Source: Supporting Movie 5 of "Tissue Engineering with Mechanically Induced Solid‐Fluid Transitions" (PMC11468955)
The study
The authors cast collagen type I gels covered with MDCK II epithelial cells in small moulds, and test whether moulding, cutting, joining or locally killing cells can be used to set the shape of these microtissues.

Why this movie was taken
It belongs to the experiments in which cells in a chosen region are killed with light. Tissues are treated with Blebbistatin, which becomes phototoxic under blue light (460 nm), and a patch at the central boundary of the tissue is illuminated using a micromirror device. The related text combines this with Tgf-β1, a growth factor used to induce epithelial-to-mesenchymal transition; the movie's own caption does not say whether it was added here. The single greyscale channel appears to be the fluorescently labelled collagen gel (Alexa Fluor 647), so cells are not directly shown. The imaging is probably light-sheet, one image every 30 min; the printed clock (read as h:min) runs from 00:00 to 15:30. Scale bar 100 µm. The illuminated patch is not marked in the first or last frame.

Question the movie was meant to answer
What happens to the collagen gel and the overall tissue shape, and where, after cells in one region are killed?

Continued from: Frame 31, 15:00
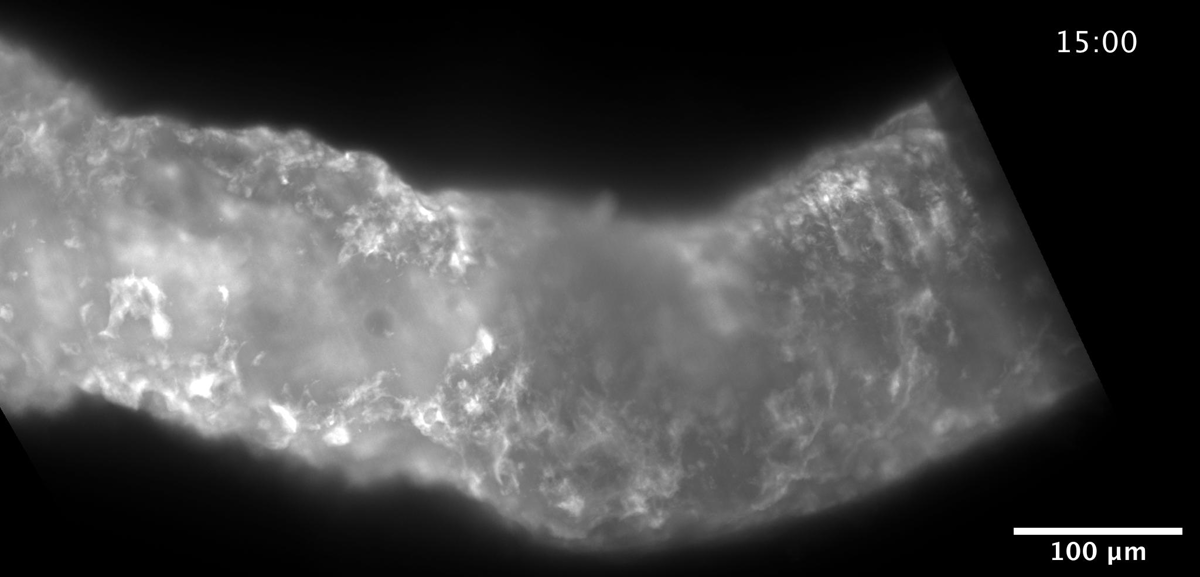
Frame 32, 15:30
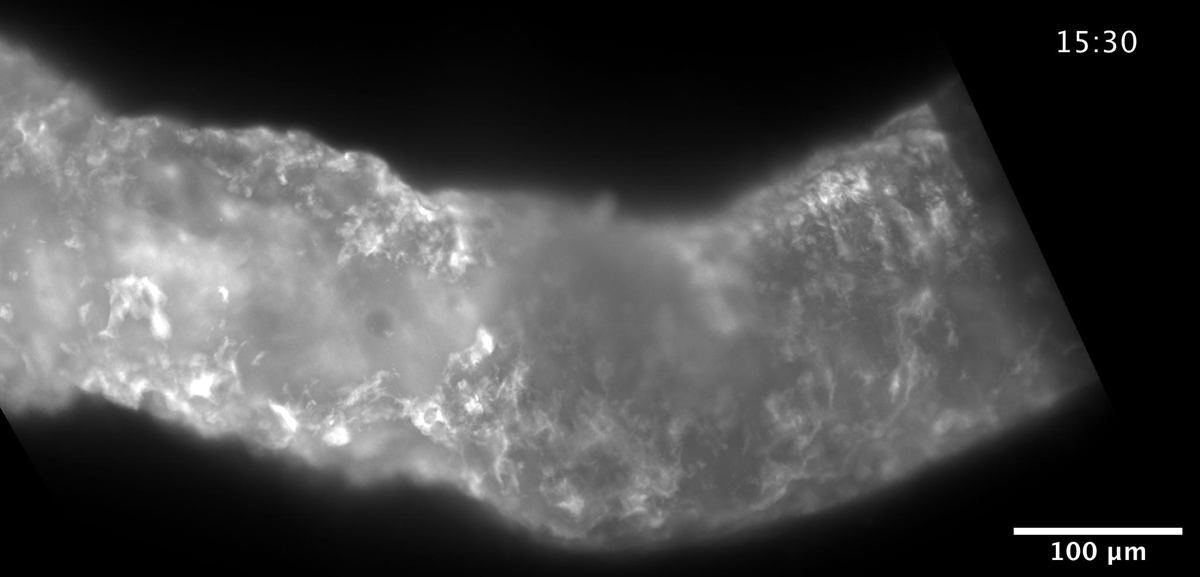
The tissue holds its bent shape through this last half hour: the arms, hinge and both margins do not measurably move, so cell pull and gel resistance still balance or remodelled collagen now bears the shape. The exception is local. Near the concave side at the far end of the left arm, a faint, cell-sized ring of collagen gives way to a brighter, branched strand, while the arch and dense aggregates nearby stay fixed and sharp. A living cell may be tugging fibres there, which would mean force is still present in a still tissue, but one frame cannot exclude a slight local roll.

Over the whole movie, the gel neither tore nor sprang back to its starting form; it first unbent, then folded at mid-span and stayed folded. Surviving cells pulling across a weakened, cell-depleted hinge would explain this, but neither the killed patch nor the cells are visible, so that link remains a guess.

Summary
MDCK cells on a collagen gel pull on its fibres through actomyosin, so tissue shape reflects cell tension against gel stiffness, and compacted collagen can fix that shape. At 00:00 the tissue was a smoothly curved band with dense collagen along its concave margin. It first unbent: the arms opened by about 17° and the band was straightest between 01:30 and 02:00, while its convex side shortened by about 10% and its concave side by less than half that. From 02:00 the balance reversed. The concave side shortened, the arms closed, and by 03:00 the concave margin had creased into two notches around a bulge. Folding passed the starting curvature by about 05:30, nearly paused at 06:00-07:00, then resumed; by 09:00 the notches had merged. It peaked near 11:30, relaxed by about 1.5° by 13:00 and then held, about 10° more bent than at the start. The gel never tore, and mid-span thickness stayed near 200 µm, so it bent rather than being digested through. Pull by surviving cells probably drove the fold, but cells were not visible.

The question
The movie answers this partly. It shows what the gel did: a smooth curve (00:00) became nearly straight (02:00), then creased (03:00) and folded into a bend concentrated at mid-span between two straighter arms (07:00, 11:00), which persisted to 15:30. The authors' caption describes a fold started by light-activated killing and places the creases on both sides of the illuminated area, as local collagen compaction. The killed patch would then be the bulge, about 200 µm wide, whose margin lost its dense, sharp collagen within three hours while matrix beside it gathered. This fits a cell-poor hinge folded by contracting neighbours. A companion movie from the same study, on another tissue, shows fragmented dead cells in the lit patch and survivors moving in over hours, so the gap in cells need not last. The movie cannot show that killing caused the fold: cell death and an unilluminated control are missing, Tgf-β1 use is unstated, and mid-span is poorly focused later on.

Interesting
1. The tissue reversed its bending at about 02:00, because different sides shortened: first the convex, then the concave. Loss of concave pull may have let the convex side win until concave cells recovered; Blebbistatin is known to lose activity in blue light [PMC4886532]. The reversal is clear; the cause is a guess. Myosin reporters, traction measurements and the light-stable inhibitor para-nitroblebbistatin would test it.

2. Dense collagen at the mid-span concave margin dimmed in the first hours, while convex strands opposite stayed sharp. Compaction there may need living cells, or that stretch may have tipped out of focus. Focus clearly contributes later: from 09:00 a small body on the margin blurs together with the fibres. I have low confidence. Volume or reflectance imaging with a death marker would decide.

3. The fold outlasted its movement, barely changing from 13:00 to 15:30. Collagen may have set in this shape, or cells may still hold it. Around mammary organoids, collagen kept most of its deformation after actin was disrupted [PMC8115695], so setting is plausible. Removing all cells with detergent at the end should leave a set fold but release a cell-held one; crosslinking or protease inhibitors could then identify how collagen sets.

